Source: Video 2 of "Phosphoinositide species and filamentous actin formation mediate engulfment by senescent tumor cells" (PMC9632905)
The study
The authors make human MCF-7 breast cancer cells senescent with doxorubicin (250 nM, 24 h), plate them with untreated MCF-7 cells, and use live imaging and fluorescent biosensors to study how the senescent "predator" cells engulf whole neighbouring "prey" cells.

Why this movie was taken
It is part of the basic description of filamentous actin in predators, here in one senescent cell filmed after it had engulfed prey. The predator expresses LifeAct-GFP (green, marks F-actin); untreated MCF-7 cells express mCherry (red). Live confocal imaging, 17 z-planes 1.6 µm apart, 4 frames per hour, for 9.75 h by the caption (the text says about 7 h), shown as 3D volume reconstructions. Title cards separate the file from the data; the first reads Video 2A, in which the upper part of the cell, above the 51.2% axial plane, is cut away to show the interior. Part B shows the whole cell; where it begins in the file is unsure. No clock is known; the box around the volume has axes in µm (one side about 103 µm).

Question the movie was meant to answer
Where is F-actin in the predator relative to the prey material inside it, and does its distribution change over time?

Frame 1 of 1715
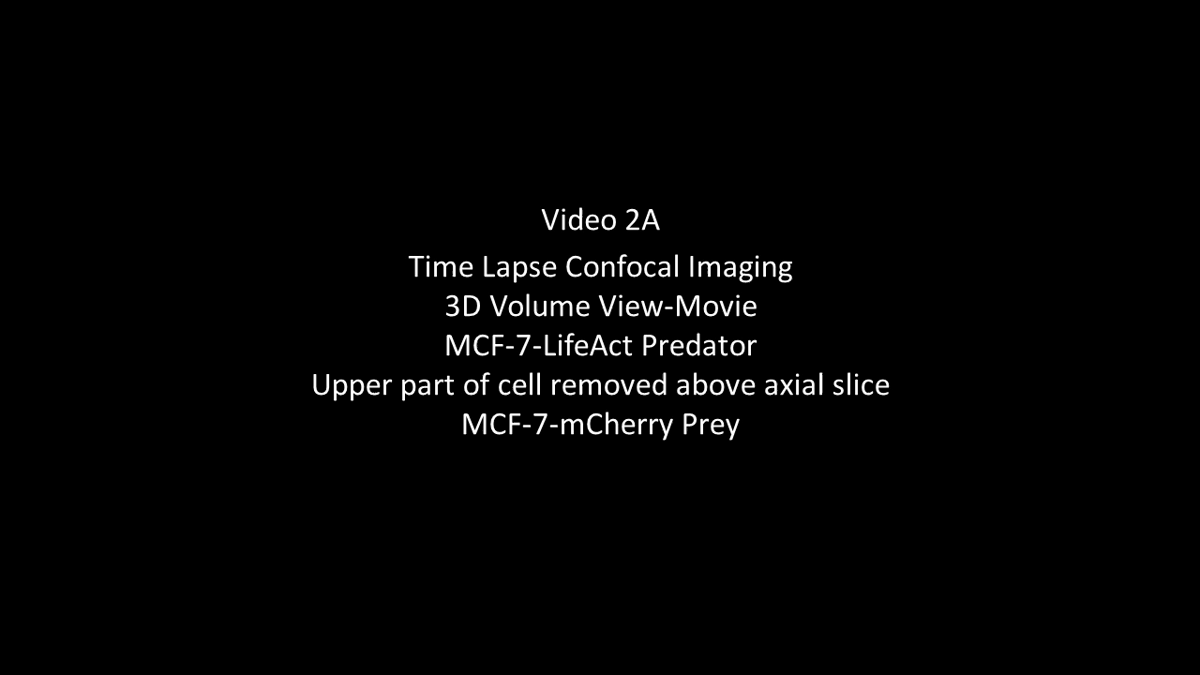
The system is a senescent MCF-7 cell that has already engulfed at least one untreated neighbour, according to the background. Doxorubicin poisons topoisomerase II and breaks DNA. In MCF-7 cells, which keep working p53, this typically leads to lasting arrest through p21, and the arrested cells become large and flat but stay metabolically active. F-actin normally forms the cortex, stress fibres and protrusions of such a cell. In phagocytes, actin also polymerises into a cup around a target, usually leaves the closed phagosome within minutes, and may return later as transient coats while lysosomes fuse and digest the contents. In entosis, by contrast, the inner cell's own actomyosin drives its entry.

LifeAct-GFP is expressed only by the predator, so it reports the predator's actin and not the prey's, while mCherry marks prey material. The experiment asks whether actin encloses the internal prey, stays at the cortex, or shifts between them over hours. At 15-minute sampling, brief coats could be missed. Lasting mCherry would not prove living prey, because this protein resists lysosomal breakdown.

The opening frame is only the title card for the cutaway view, so it gives no evidence yet about the cell's state.

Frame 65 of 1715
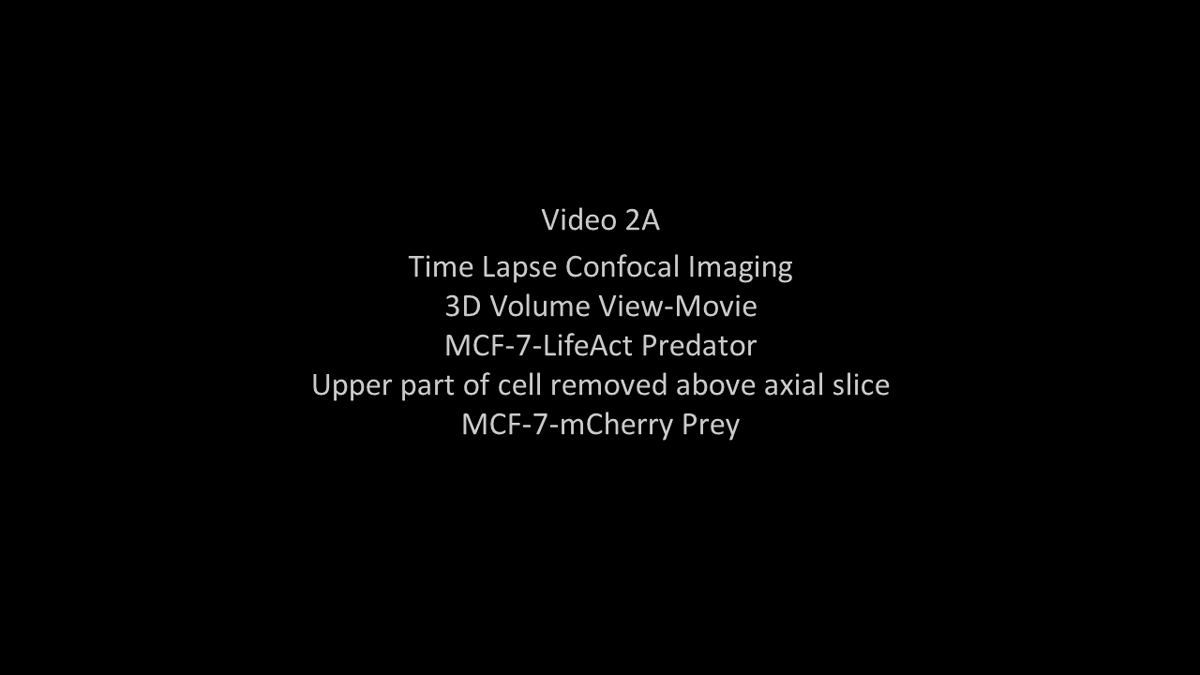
The predator and its prey are still not in view: the title card is only fading, so no biological time has passed and nothing can yet be said about where actin sits.

The coming cutaway matters for how the cell is read. With the upper part removed, F-actin bordering engulfed material inside the cell can be told apart from cortical actin lying over it, which a whole-cell view would superimpose. If the predator keeps actin around its prey, LifeAct-GFP should form a rim around the mCherry material at the cut face; if actin has left the vacuole, the signal should be mainly at the outer cortex and the base. With planes 1.6 µm apart, however, a thin vacuolar coat pressed against the cortex would be hard to separate from it.

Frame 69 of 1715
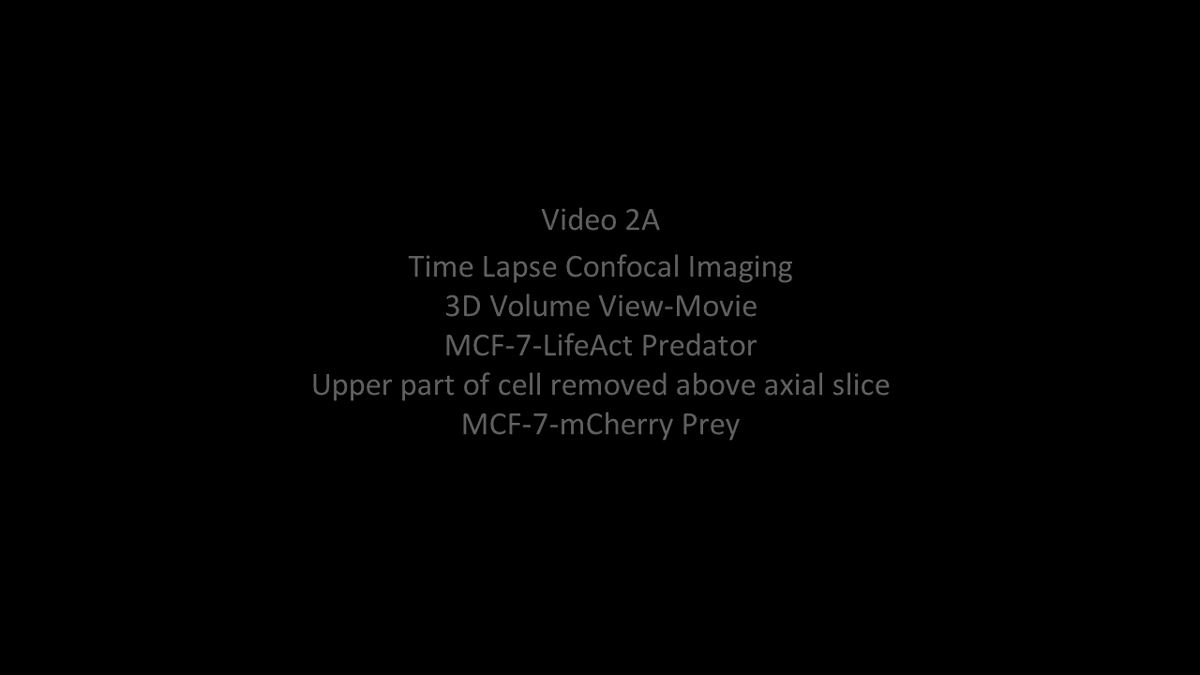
The predator cell and its prey are still out of view: only the title card has dimmed further, so this interval carries no biological time and the dimming says nothing about LifeAct-GFP or mCherry. The state of the predator's actin and of the engulfed material remains unknown, and the earlier expectations are neither supported nor weakened.

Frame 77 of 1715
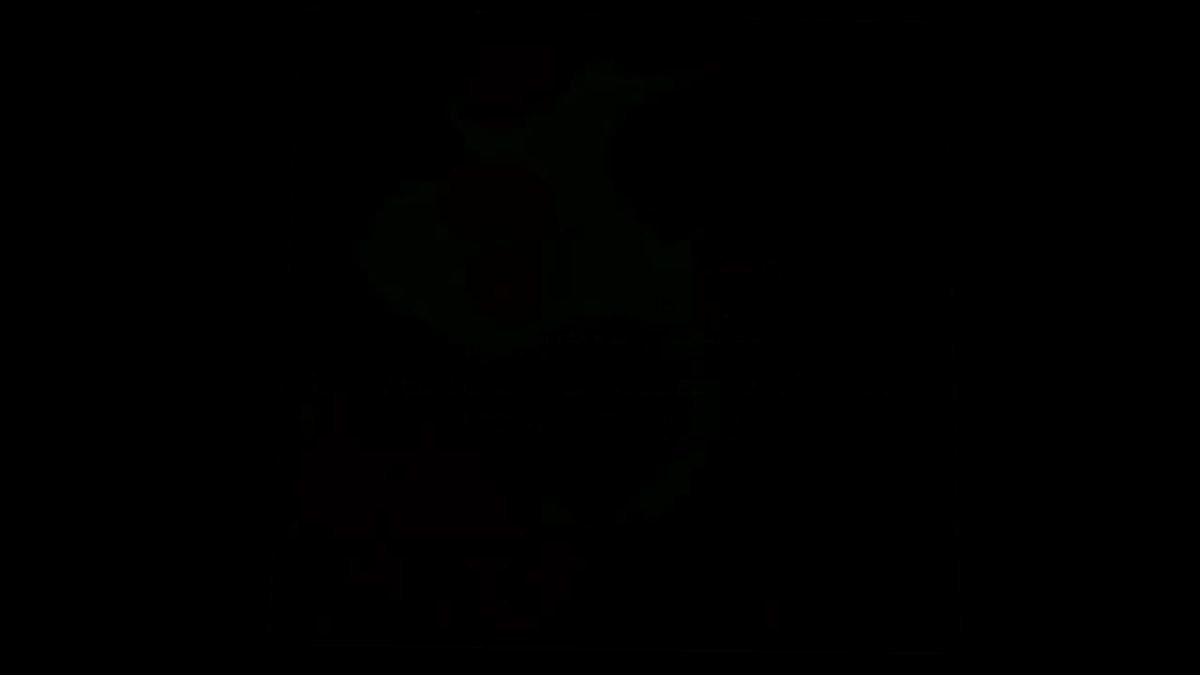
The predator comes into view already holding prey: its LifeAct-GFP-positive body encloses two rounded mCherry masses, the larger roughly 15 µm across by the box scale, so uptake of these happened before filming. They may be two prey, or one prey breaking up in a vacuole; a single, very faint view cannot tell.

The cell is large and irregular, with a forked, tapering arm at one end and, at the other, a curved LifeAct-GFP-positive edge around a dim interior, which may be a second lobe. This is a spread, strongly adherent form typical of doxorubicin-induced senescence. Two projections flank another mCherry-positive object at the cell's edge. This could be the start of a cup around new prey or simply contact between neighbours, and only later time points can decide. Other mCherry cells lie outside, apparently not enclosed.

The image is still fading in, so the coarse, nearly uniform LifeAct-GFP cannot yet show whether actin rims the prey or sits at the cortex. No change over time is measurable yet.

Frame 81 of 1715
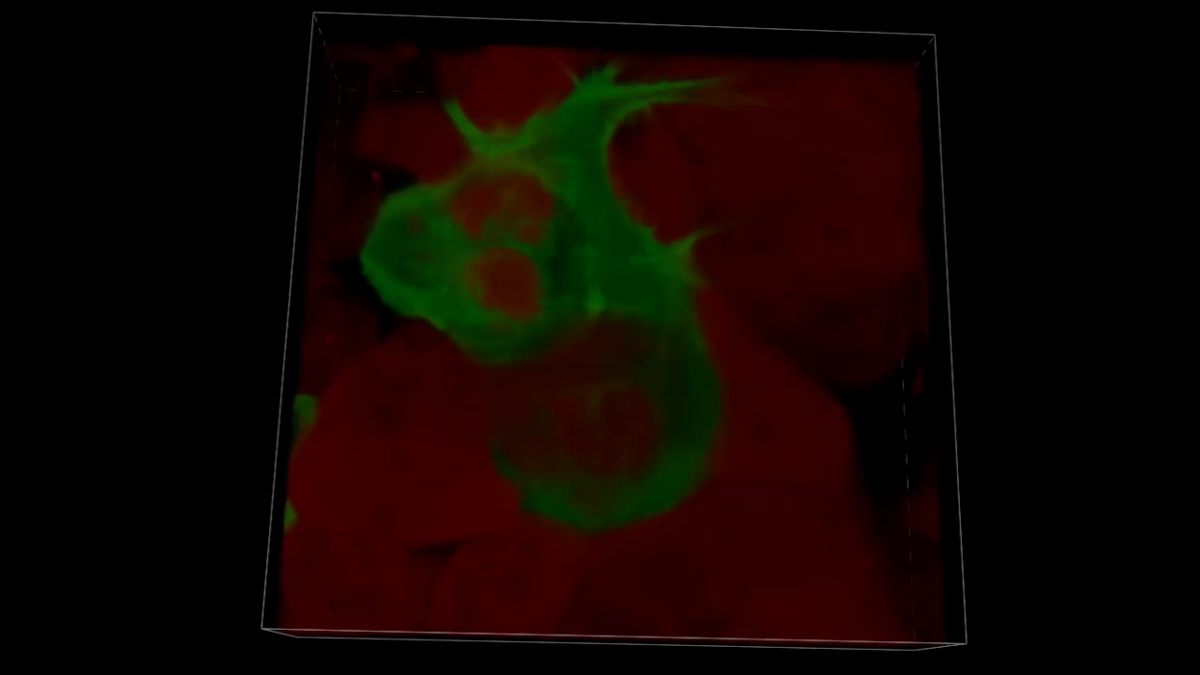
The predator is wedged into a nearly continuous sheet of untreated neighbours, and its F-actin is now legible. LifeAct-GFP is strongest along the outer edge, in the tapering arms with their fine spikes, and in a small focus inside the body. This suggests a cortex and bundles under tension between adhesion points. No bright, continuous actin rim is visible around the two mCherry masses, but cortical LifeAct-GFP lying over them on this face could hide one, so absence of a vacuolar coat cannot be concluded. The upper mass is mottled and the lower one smoother, perhaps different stages of breakdown.

The curved edge at the far end belongs to a second lobe, about 35 µm across, around a rounded interior with weak mCherry. This could be a large, partly degraded prey, the predator's own nuclear region, or a lobe curled around a neighbour. Concave edges recur between the arms, which weakens the cup reading. Only the fade-in has progressed; no change in the cell is evident.

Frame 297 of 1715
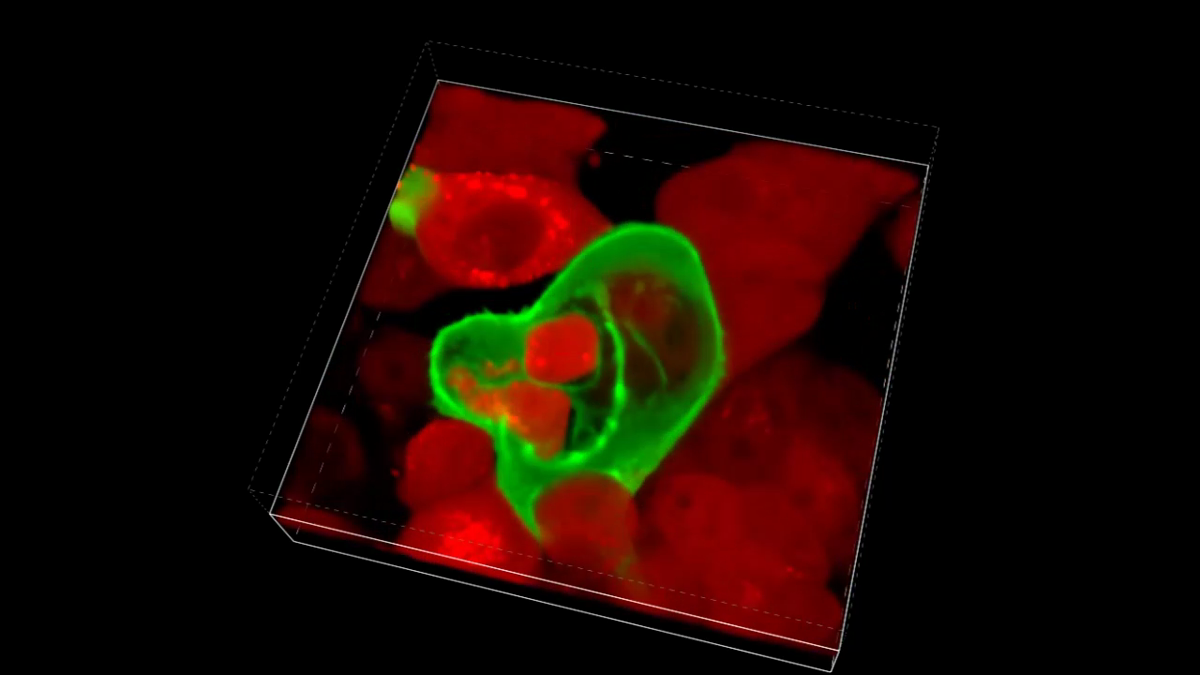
The predator keeps F-actin inside as well as at its surface: with the upper half removed, LifeAct-GFP forms a bright, curved band around the compartment holding both mCherry masses, merging with the cortex on the outer side.

The band does not fit tightly around each mass. It lies several µm away on the inner side, across a dim, strand-crossed gap, so this is probably one large vacuole with shrunken or fragmented prey. A second LifeAct-GFP cell pressed against the predator could also give such a boundary. The rounded, LifeAct-poor region in the larger lobe is probably the predator's displaced nucleus, though older prey remains possible.

Once the cut is complete the view holds still and the recording advances four 15-minute steps. In that hour the predator draws in the spiked corners of its larger lobe, which becomes smoothly rounded, and its tapering arm shortens. The actin band turns from an even arc into a thicker, beaded one, and the prey masses shift inside it. A gap opens beside the cell and a small LifeAct-positive body appears at the field's edge. This suggests cortical contraction with some loss of adhesion, although the neighbours change outline too, so a drift in focus could contribute.

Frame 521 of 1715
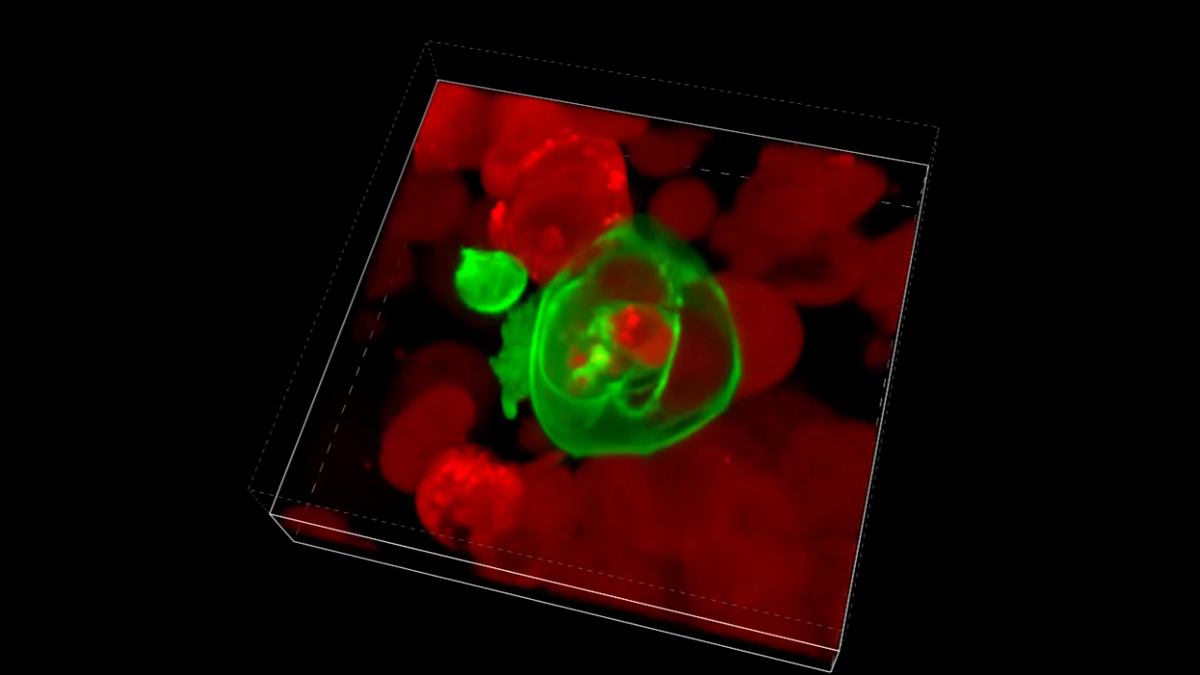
Over about 3.75 h the predator pulls itself into a compact cell, and at the end its prey break apart. The tapering arm goes first, within roughly the first 75 minutes. The side lobe holds until about the last 45 minutes, then is drawn in, leaving a ruffled LifeAct-GFP-positive fringe. The view is fixed, so this is real reshaping, probably cortical actomyosin contraction with loss of adhesion.

Inside, the lower prey mass goes from smooth to granular and dimmer while the upper one stays compact. As the lobe is withdrawn, the two line up as one elongated body, and within a single 15-minute step the brightest mCherry at the cut face falls by about 90%, leaving fragments. That is abrupt for digestion alone; bursting or dispersal of softened prey fits better, though a taller cell could also bring another level to the cut. F-actin persists but rearranges: the curved band gives way to nested rims, one briefly closing tightly around the upper mass, and finally bright patches among the fragments.

Two dim mCherry-channel regions form separate, smooth compartments, either nuclear lobes or older prey. A small LifeAct-positive body moves in and rounds up beside the predator without being engulfed.

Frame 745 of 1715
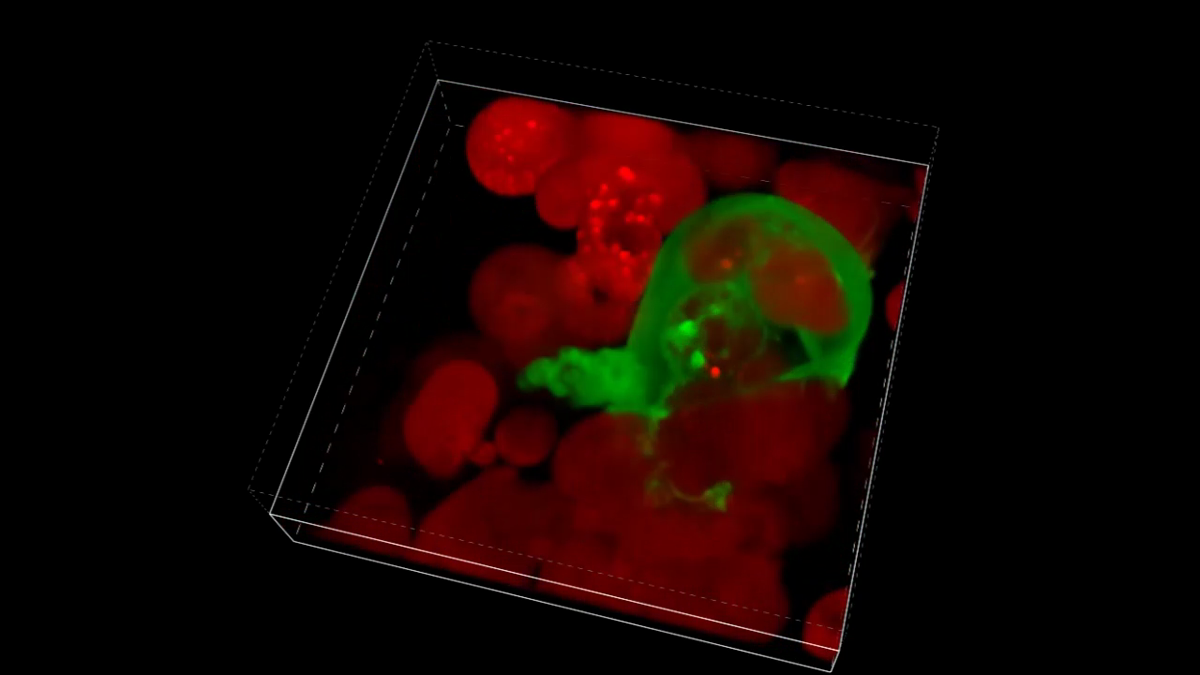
Over about 3.75 h the predator reduces its prey to remnants and becomes protrusive again. In the first hour a last mCherry mass remains inside thin LifeAct-GFP rims; one step later only specks are left, and these dwindle to one bright and one or two faint ones. Because mCherry resists breakdown in lysosomes, this suggests fragmentation and dispersal as well as digestion, though some pieces may lie above the cut.

F-actin does not simply return to the cortex. After the mass breaks up, LifeAct-GFP outlines a rounded compartment about 20 µm wide with specks in and around it, which then shrinks to a lacy region with bright foci. In other senescent MCF-7 cells the vacuole also outlasts its prey for hours [PMC10669708]. GFP dims in acid, so the foci are more likely cytosolic than inside lysosomes.

From the pole opposite the fringe, a large thin-walled lobe appears at an actin-dense neck for one time point, then only a short finger; probably a bleb, though a second labelled cell is possible. The fringe becomes a knobbly protrusion whose tail extends, retracts and re-forms. Another process reaches among the lower neighbours, encloses none and thins to a beaded strand. The two smooth compartments persist, one becoming as bright as the neighbours. The small LifeAct-positive body leaves the cut view early.

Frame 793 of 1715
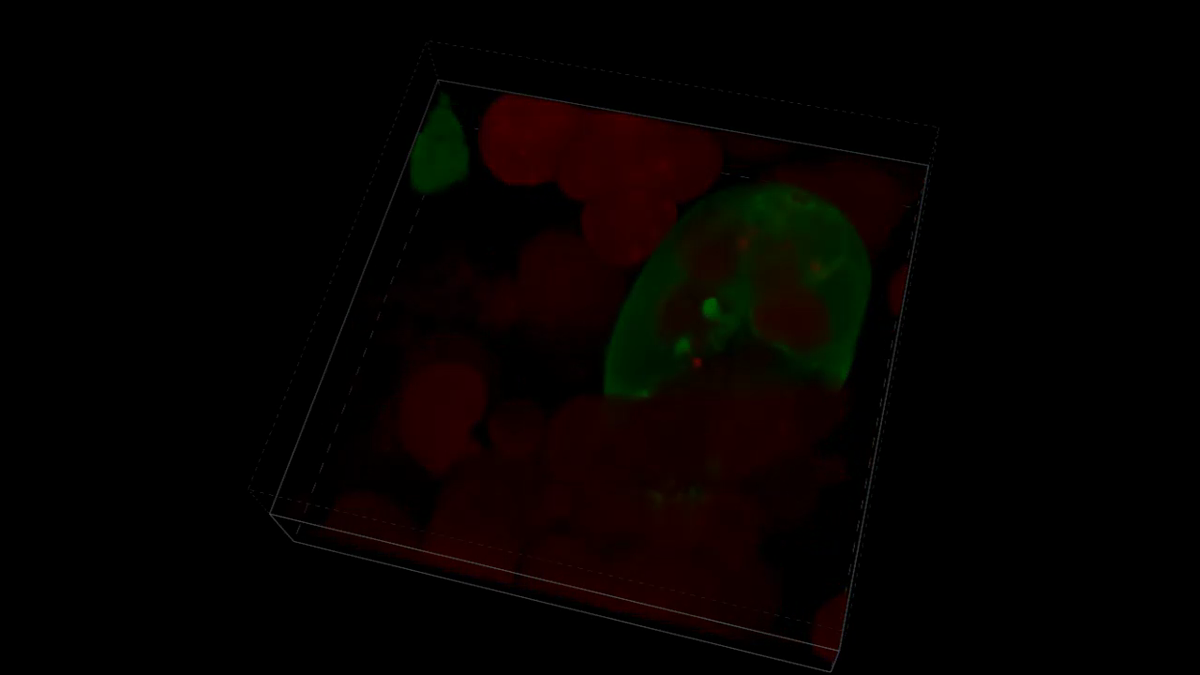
The predator settles into a smooth, domed body as the knobbly LifeAct-GFP-positive piece separates from it. A clear gap opens, and the freed piece is compact with a dark centre, so the protrusion was either a separate LifeAct-positive cell lying against the predator or a fragment it shed. One time point later that piece is gone and a tapered LifeAct-positive body sits at the far edge of the field. If it is the same one, it crossed tens of µm in about 15 minutes, very fast for MCF-7; a different cell entering is equally possible.

Among the lower neighbours, the predator's thinned strand ends in a LifeAct-positive ring and finally breaks into separate pieces, so it is probably being left behind.

Inside, F-actin remains in two main foci and thin rims around the remnant vacuole, beside one bright mCherry speck and one or two fainter ones. Actin has therefore not all returned to the cortex, although most prey signal has gone. This suggests continuing membrane remodelling late in digestion. At the end the sequence is fading out, so lower brightness and weaker rims cannot be read as actin loss.

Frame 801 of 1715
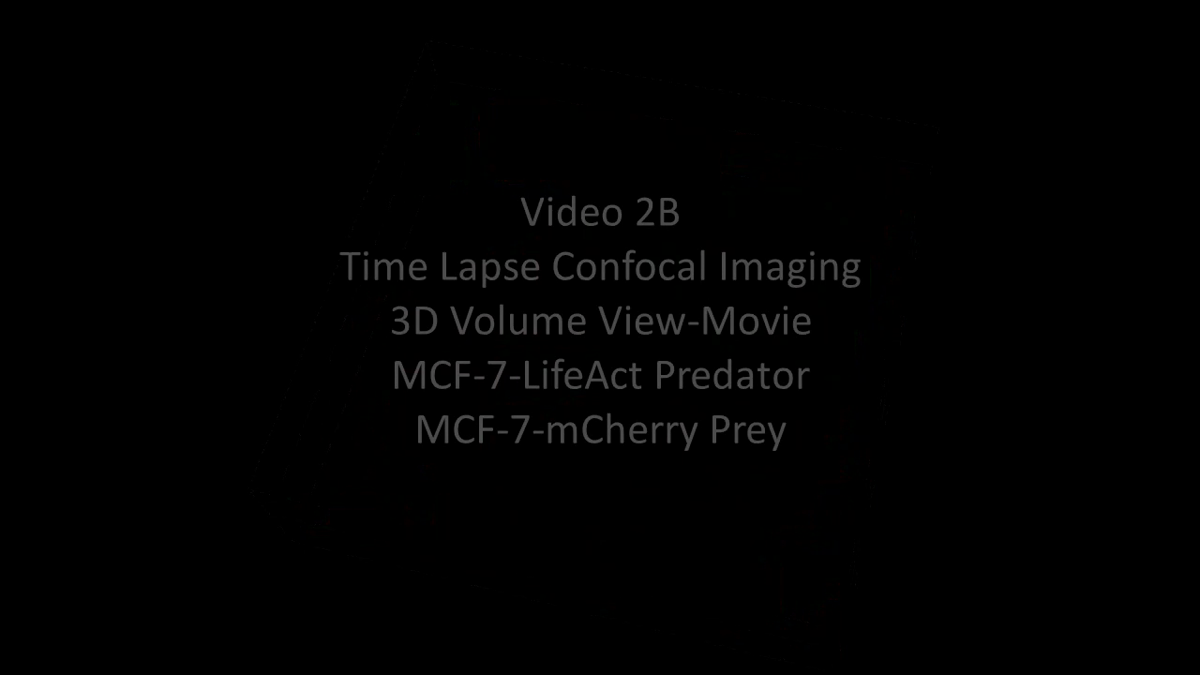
The predator makes no visible change here: the cutaway series fades out with its F-actin foci, remnant vacuole and few mCherry specks unchanged, and the title card for part B replaces it. The fading is not loss of LifeAct-GFP or of prey.

Part B shows the whole cell, probably the same recording started again, so intact prey reappearing inside would mean a return to an early time point, not new engulfment. The full volume can test what the cut left open: whether the mCherry masses were truly broken down or partly moved above the cut plane, whether the knobbly LifeAct-positive piece was joined to the predator or was a separate cell, and how far rounding made the cell taller. Its weakness is that cortical F-actin will overlie the vacuolar rims, so part A remains the better evidence for internal actin.

